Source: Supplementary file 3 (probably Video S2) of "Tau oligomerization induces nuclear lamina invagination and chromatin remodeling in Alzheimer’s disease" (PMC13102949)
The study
The authors examine the relation between tau assembly and the nucleus in post-mortem human brain, PS19 tau mice and human iPSC-derived neurons. In the neurons they use OptoTau (4R1N tau fused to mCherry and Cry2Olig), in which 488-nm blue light drives Cry2Olig to self-associate. The control, mCherry::Cry2Olig, carries no tau.

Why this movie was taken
It belongs to the live imaging of the two constructs in iPSC-derived neurons during a blue light time course of about 30 min. The file has no construct label; file order suggests OptoTau, with the control in the other movie, but this is not certain. Red is mCherry, marking the expressed construct; green is NucSpot Live 488, a DNA dye marking the nucleus. Single panel; the printed clock runs from 0 to 29 min 50 s, over 59 frames (about 31 s apart if evenly spaced). Scale bar 10 µm.

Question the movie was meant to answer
During blue light exposure, how are the red granules distributed and how do they move, and does the shape of the nucleus change or stay the same?

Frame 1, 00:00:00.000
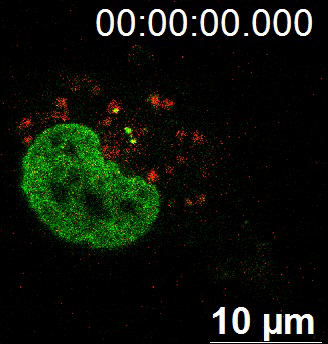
The system is a human iPSC-derived neuron, probably expressing OptoTau, although the tau-free control cannot be ruled out. Tau normally binds microtubules in the neuronal cytoplasm, and the microtubule array and lamina both bear on the shape of the nucleus; in human neurons carrying tau mutations, microtubules press folds into the envelope (PMC6335264). Blue light makes Cry2Olig self-associate, so the experiment asks whether forcing the construct to cluster, with or without tau, changes where it sits and deforms the nucleus. The 488-nm light that excites NucSpot would also activate Cry2Olig, so even this first frame may not be a truly dark state.

The neuron already holds mCherry in discrete cytoplasmic granules, with a finer dispersed signal inside the hollow of the nucleus. The granules gather mostly on one side of the nucleus, with some beside its envelope and a few in the notch. They could be early Cry2Olig clusters, or construct held in lysosomes, where mCherry survives acid. Three small bodies outside the nucleus also give signal in the NucSpot channel, probably trapped dye or lysosomal autofluorescence.

The nucleus, about 13.6 µm long and 9.6 µm wide, is intact and bean-shaped, with a mostly smooth outline and NucSpot-poor areas that are probably nucleoli. Its broad indentation faces the granules and already has a faint shoulder in its floor. Because this hollow exists at time zero, it cannot be credited to the light exposure that follows, and a centrosome or Golgi region could occupy it.

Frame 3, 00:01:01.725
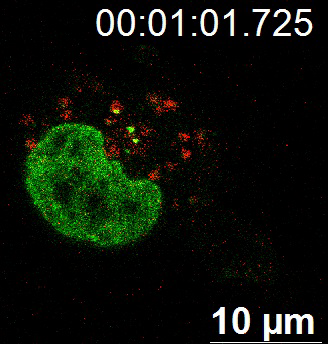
The nucleus is starting to change contour on the side facing the granules. In the first minute its shallow hollow takes on a more stepped profile, with a small bulge of chromatin between two tighter indentations, while the opposite side stays smoothly rounded. This builds across successive frames, but it is well under a micrometre, and a slight tilt of the nucleus or change in focal plane could produce it, so calling it deformation is premature. If real, local cytoskeletal force on a compliant lamina is a plausible cause.

The mCherry granules stay in the cytoplasm as the same loose population, mostly making submicron shifts, some shared with the nucleus. One beside the hollow brightens, an outlying pair fades, and another now abuts the far flank of the envelope; movement through the optical section could explain much of this. The granules near the hollow are not visibly pressing into it. No burst of new clusters appears, so Cry2Olig assembly either gives little visible change here or was already under way.

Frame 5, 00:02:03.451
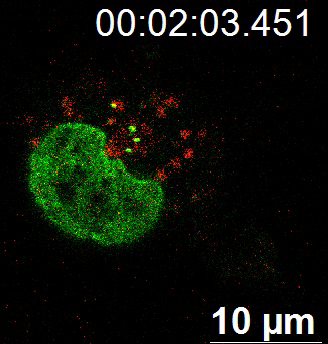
The stepped contour facing the granules persists through this second minute, so it is more than frame-to-frame noise, but the nucleus is not visibly collapsing or folding further. The upper indentation stays tight, while the lower one opens into a gentler slope. The nucleus also shifts by a few tenths of a micrometre, and its nucleolus-like areas change slightly, so a small tilt could still contribute.

The diffuse mCherry patch beside the upper indentation now lies against the envelope there. That contact could reflect construct gathering at a perinuclear hub, or organelles filling an existing hollow; it does not show that granules push the nucleus in. Granules near the lower lobe move roughly half a micrometre, only partly with the nucleus, suggesting tethered or confined motion rather than long-range transport.

A body in the NucSpot channel swings around its neighbouring mCherry granule, so these are probably separate or subdivided compartments, such as lysosomes. Another brightens near the hollow, perhaps entering focus.

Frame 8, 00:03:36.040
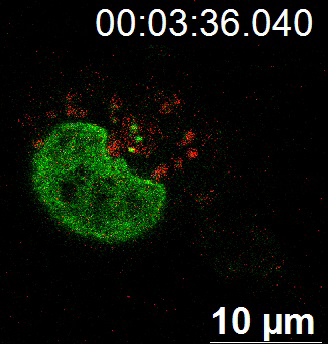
The nucleus keeps its tight upper indentation, but the lower half of its hollow goes on flattening. Chromatin now slopes almost straight from the small bulge to the lower lobe, whose corner has become sharper. The opposite side stays smoothly rounded, so this is a subtle local change rather than progressive invagination. At the same time the whole nuclear section is getting smaller, by now about 7% less area than at the start. Cytoskeletal tension on the lamina could explain the local flattening, but a nucleus sinking or tilting through the focal plane would explain both changes.

The whole region shifts by about 0.3 µm, with the nucleus and the outer mCherry granules moving together, which points to shared cell or stage drift rather than transport of individual granules. Against that drift, the granule beside the lower lobe becomes larger and lies closer to the envelope, while a group above the upper lobe spreads out. The patch in the upper notch stays put, consistent with confinement there.

The outlying NucSpot-channel body disappears only in the last half minute, as its neighbours dim and the rim along the hollow sharpens. A small focal change is likelier than its breakdown.

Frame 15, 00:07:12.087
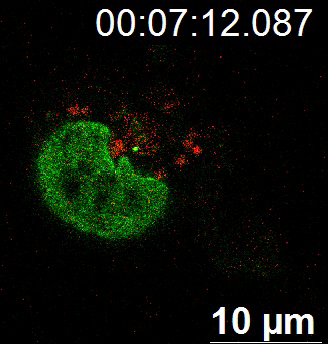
The nucleus abruptly opens a narrow cleft at the upper indentation. The notch and its chromatin knob become slightly more distinct from about four minutes, but chromatin still fills the place of the cleft at 6:41. By 7:12 NucSpot signal there has dropped to less than half the nuclear level and the floor of the indentation lies about half a micrometre deeper, leaving the former bulge as a finger of chromatin. The far side stays rounded. Local cytoskeletal force on the lamina could fold the envelope this way. But the nuclear section, which loses about 11% of its starting area by six minutes and then levels off, and the changing nucleolus-like areas suggest that the optical section has also been moving, so it may be revealing an existing fold.

The mCherry patch becomes more compact at the mouth of the cleft, but does not visibly fill its tip. It could be tethered beside the fold; the frames do not show that it pushes. The granule at the lower lobe dims instead, although the contour there changes little. Other granules make only short shifts.

Two NucSpot-channel bodies fade together around five minutes while one persists at the same spot relative to the nucleus, fitting movement of the first two out of focus.

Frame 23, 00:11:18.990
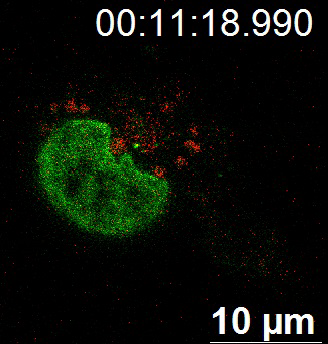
The nucleus keeps the cleft it opened at seven minutes. Its floor stays at nearly the same depth below the chromatin knob throughout this interval. Only the thin tip varies, partly filling with NucSpot signal at about nine minutes and clearing again by 10:48. The nucleus neither folds further nor relaxes, so the opening looks like a single step to a new, stable contour. A lamina held under steady cytoskeletal load would behave this way. So would a standing fold that has come into the optical section and stayed there, because the nuclear section also holds a constant area. The far side stays rounded.

The mCherry patch keeps its place at the notch but thins briefly at about 10:17 while the cleft stays open, which fits tethering at a perinuclear site and weakens any idea that it drives the fold. The granule at the lower lobe brightens again from about nine and a half minutes, close against the envelope, without a matching dent. Other granules shift only locally, with no obvious burst of assembly.

A NucSpot-channel body appears briefly above the notch; a mixed-signal one lies nearer the envelope a minute later, possibly a moving lysosome.

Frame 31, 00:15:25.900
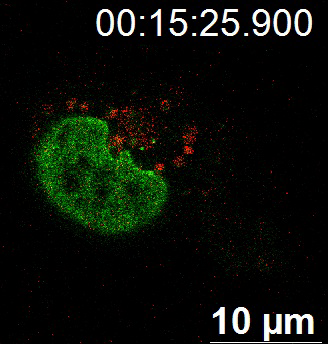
The nucleus holds its folded shape through these four minutes: the upper cleft widens a little at its base into an open V beside the chromatin knob without going deeper, and the far side stays rounded. The other change is along the lower half of the hollow, where the straight slope becomes a shallow step with a flatter shelf and a rounder lobe corner. These are submicron adjustments of a compliant envelope or a slightly different section through it, with no sign of progressive collapse.

The lower-lobe mCherry granule stays bright and close to that shelf until about 14 and a half minutes, then grows smaller and ends less pressed against the envelope. The notch patch becomes sparser by the end while the notch remains, so neither site suggests that granules hold the dents open. The outer granules regroup into a short arc, and a new one with some NucSpot-channel signal appears beside the upper lobe after about 13 minutes and persists, probably by arrival or entry into focus.

In the hollow, the NucSpot-channel body present since the first minutes fades slowly in place while two others brighten, each at its own fixed spot relative to the nucleus. Bodies anchored in the perinuclear cytoplasm and passing through the focal plane explain this better than travelling lysosomes.

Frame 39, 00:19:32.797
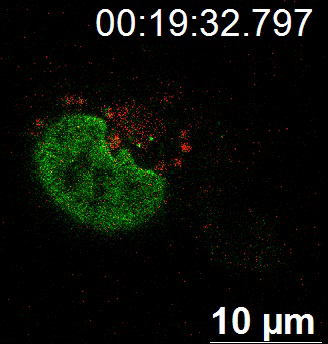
The nucleus stays in its folded shape for these four minutes. The notch and chromatin knob persist, the far side stays rounded, and the shelf by the lower lobe only softens back toward a slope as its rim signal weakens at the end. Before that, one point on the shelf rim repeatedly stands out in the NucSpot signal, probably chromatin at the rim. A fold this steady, well after the start of light exposure, suggests that lamina and cytoskeletal forces are near balance, with no progressive collapse. Slight tilt or refocusing could explain what remains.

The notch mCherry patch, sparse at the start, becomes denser again without the notch deepening, so the construct's local amount and the fold still vary independently. The lower-lobe granule dims, recovers and dims again at nearly the same spot, as expected if a tethered body crosses the optical section. The outer arc keeps its arrangement, while a granule becomes clearer beside the upper lobe's outer flank by 18 minutes.

The mixed-signal granule on the hollow side of the upper lobe flares in the NucSpot channel at 16:58 and again at 18:31 and is faint between, so a small dye-containing body, perhaps a lysosome, probably moves in and out of focus beside it. The paired bodies in the hollow hold their spacing throughout, confined, probably by the perinuclear cytoplasm.

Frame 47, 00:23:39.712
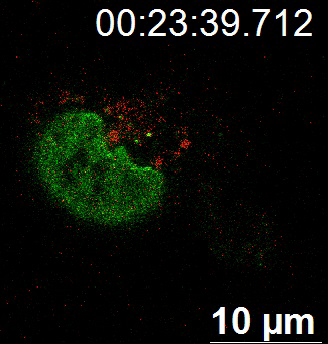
The nucleus keeps its folded architecture, with no progressive infolding after more than 20 minutes of imaging. The notch and chromatin knob persist and the far side stays rounded. In outline the lower hollow changes most: its slope squares off again into a flat shelf, making the knob stand out. Because this shelf has formed, softened and returned, it looks more like reversible flexing of a compliant envelope, or small changes in optical section, than lasting deformation. The nuclear section, steady for more than ten minutes, also loses about another 5% of its area as its far rim blurs slightly, so renewed focal drift is likely.

The NucSpot signal sharpens along the shelf after a bright spot flares there at about 20 minutes. It lies at the same rim point that stood out several times in the previous four minutes, which favours rim chromatin over a passing dye-containing body. The adjacent mCherry granule dims and recovers without a matching dent.

The nucleus, notch patch, outer granules and paired NucSpot-channel bodies shift together by roughly 0.4 µm, mostly shared drift. The pair keeps its spacing, supporting confinement, and another small body becomes visible higher in the hollow from about 23 minutes. The notch patch ends compact, while the granules around the upper lobe's outer edge become fainter, more likely through focus or bleaching than disassembly.

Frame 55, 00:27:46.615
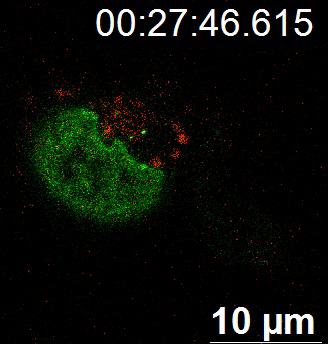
The nucleus still holds its folded shape almost 28 minutes into imaging, with no progressive infolding. The notch opens slightly and the chromatin knob becomes blunter. The shelf by the lower lobe slopes, squares off and slopes again within a few minutes, so it is probably reversible flexing or a changing optical section rather than a new deformation. The far side stays rounded.

The notch mCherry patch loosens from about 24 minutes and only partly regathers, without the notch closing or deepening. The lower-lobe granule dims, then returns against the envelope by 27 minutes, next to a NucSpot spot on the rim that stays bright for the last minute. This is the same rim point that flared at 20 minutes, so chromatin at the rim is likelier than a dye-containing body touching the envelope.

The outer granules become distinct again, as does a cluster above the upper lobe, so I now favour focus over bleaching for their earlier fading. The paired NucSpot-channel bodies keep their spacing, still confined in the hollow.

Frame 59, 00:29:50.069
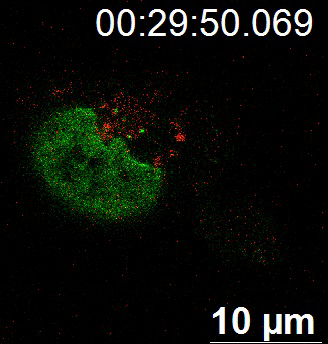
The nucleus ends the half hour still folded, with its notch and chromatin knob in place and its far side rounded. The notch narrows, gapes and narrows again in the last minute while its floor moves by only about a tenth of a micrometre, so this is more small flexing or a shift in optical section than renewed infolding. The NucSpot spot on the rim is gone within half a minute, and a continuous bright edge lines the shelf by the end. That favours rim chromatin coming into focus over a separate dye-containing body.

The mCherry patch is dense in the notch again, while the lower-lobe granule shrinks and then returns at the lobe's corner; neither change tracks a lasting dent. The paired bodies stay confined.

Overall, the construct stays mainly cytoplasmic and perinuclear, moving locally. The hollow became stepped in the first minutes, a cleft opened abruptly at about seven minutes, and this contour then persisted. Over the half hour the nuclear section shrank by a little under a fifth, and NucSpot and mCherry dimmed. Without a dark baseline or confirmed construct identity, this cell cannot show that light-driven tau assembly caused the fold.

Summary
Cry2Olig self-associates in blue light; if this neuron expresses OptoTau, clustering would bring tau together where microtubules and lamina help set nuclear shape. At 0 min, mCherry is already in discrete cytoplasmic granules, mostly beside the hollow of a bean-shaped, nearly smooth nucleus. From about 1 min the hollow becomes more stepped. Between 6:41 and 7:12 a narrow cleft opens abruptly at its upper indentation. It never closes: it widens slightly after 11 min, and notch and chromatin knob persist to 29 min 50 s, while the lower shelf alternates between sloped and squared and the far side stays rounded. An mCherry patch stays at the notch and a granule near the lower lobe; their brightness varies independently of the dents. Other granules make short, local movements, and I saw no burst of assembly. The fold could reflect cytoskeletal load on a compliant lamina, as microtubules do in tau-mutant human neurons (PMC6335264), but tilt or focal drift could mimic much of it.

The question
Partly answered. The granules are cytoplasmic and concentrated on the hollow side of the nucleus, with the clearest perinuclear sites at the notch and lower lobe (0, 3:36, 11:18, 23:39 and 29:50). Relative to the nucleus they typically move about 0.2 µm between frames, sharing a net drift of nearly 2 µm with it over the movie; half-minute sampling would miss fast transport. The nuclear contour changes: the nearly smooth hollow at 0 is stepped by 3:36, cleft beside a knob at 7:12, and still notched at 11:18 and 29:50. This is local remodelling of an existing hollow. In the companion movie of the paper, an oval nucleus keeps a smooth outline for 26 min, yet its neuron also holds granules from the first frame, so having granules at time zero, by itself, distinguishes neither cell. One cell per movie, one optical section, unconfirmed constructs and no dark baseline leave open whether this is true deformation, and whether tau or light caused it.

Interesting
1. A pocket low in signal, roughly 3 to 3.5 µm long and 2 µm deep, lies between the knob, shelf and granules. It is visible within the first minutes and clearest late. Its mCherry signal is close to that beyond the outer granules, so it may be ordinary cytoplasm rather than an excluding vacuole or large organelle. Low confidence; membrane, Golgi, centrosome and lysosome markers in z-stacks would test it.

2. The nuclear section loses about 11% of its area in the first six minutes, holds steady until about 20 min, then shrinks again to a total of 16 to 18%, while NucSpot dims by about a third and the far rim blurs. The companion nucleus shows no such early loss. The nucleus may be losing volume under light or dye stress, but focal drift is likelier, because perinuclear bodies also fade in the first phase. Confident of the smaller section, unsure of cause; volumetric imaging with a lamin reporter and low-dose or dye-free controls would decide.

3. Mean mCherry outside the nucleus falls by nearly half and fewer granules stand out, but the finely dispersed mCherry in the hollow falls by only about a fifth, after rising over the first five minutes. This could mean redistribution or partial dispersal, opposite to simple light-driven clustering, or just defocus and bleaching. Low confidence; z-stacks, FRAP, LAMP1 labelling and a light-insensitive Cry2 would distinguish these.

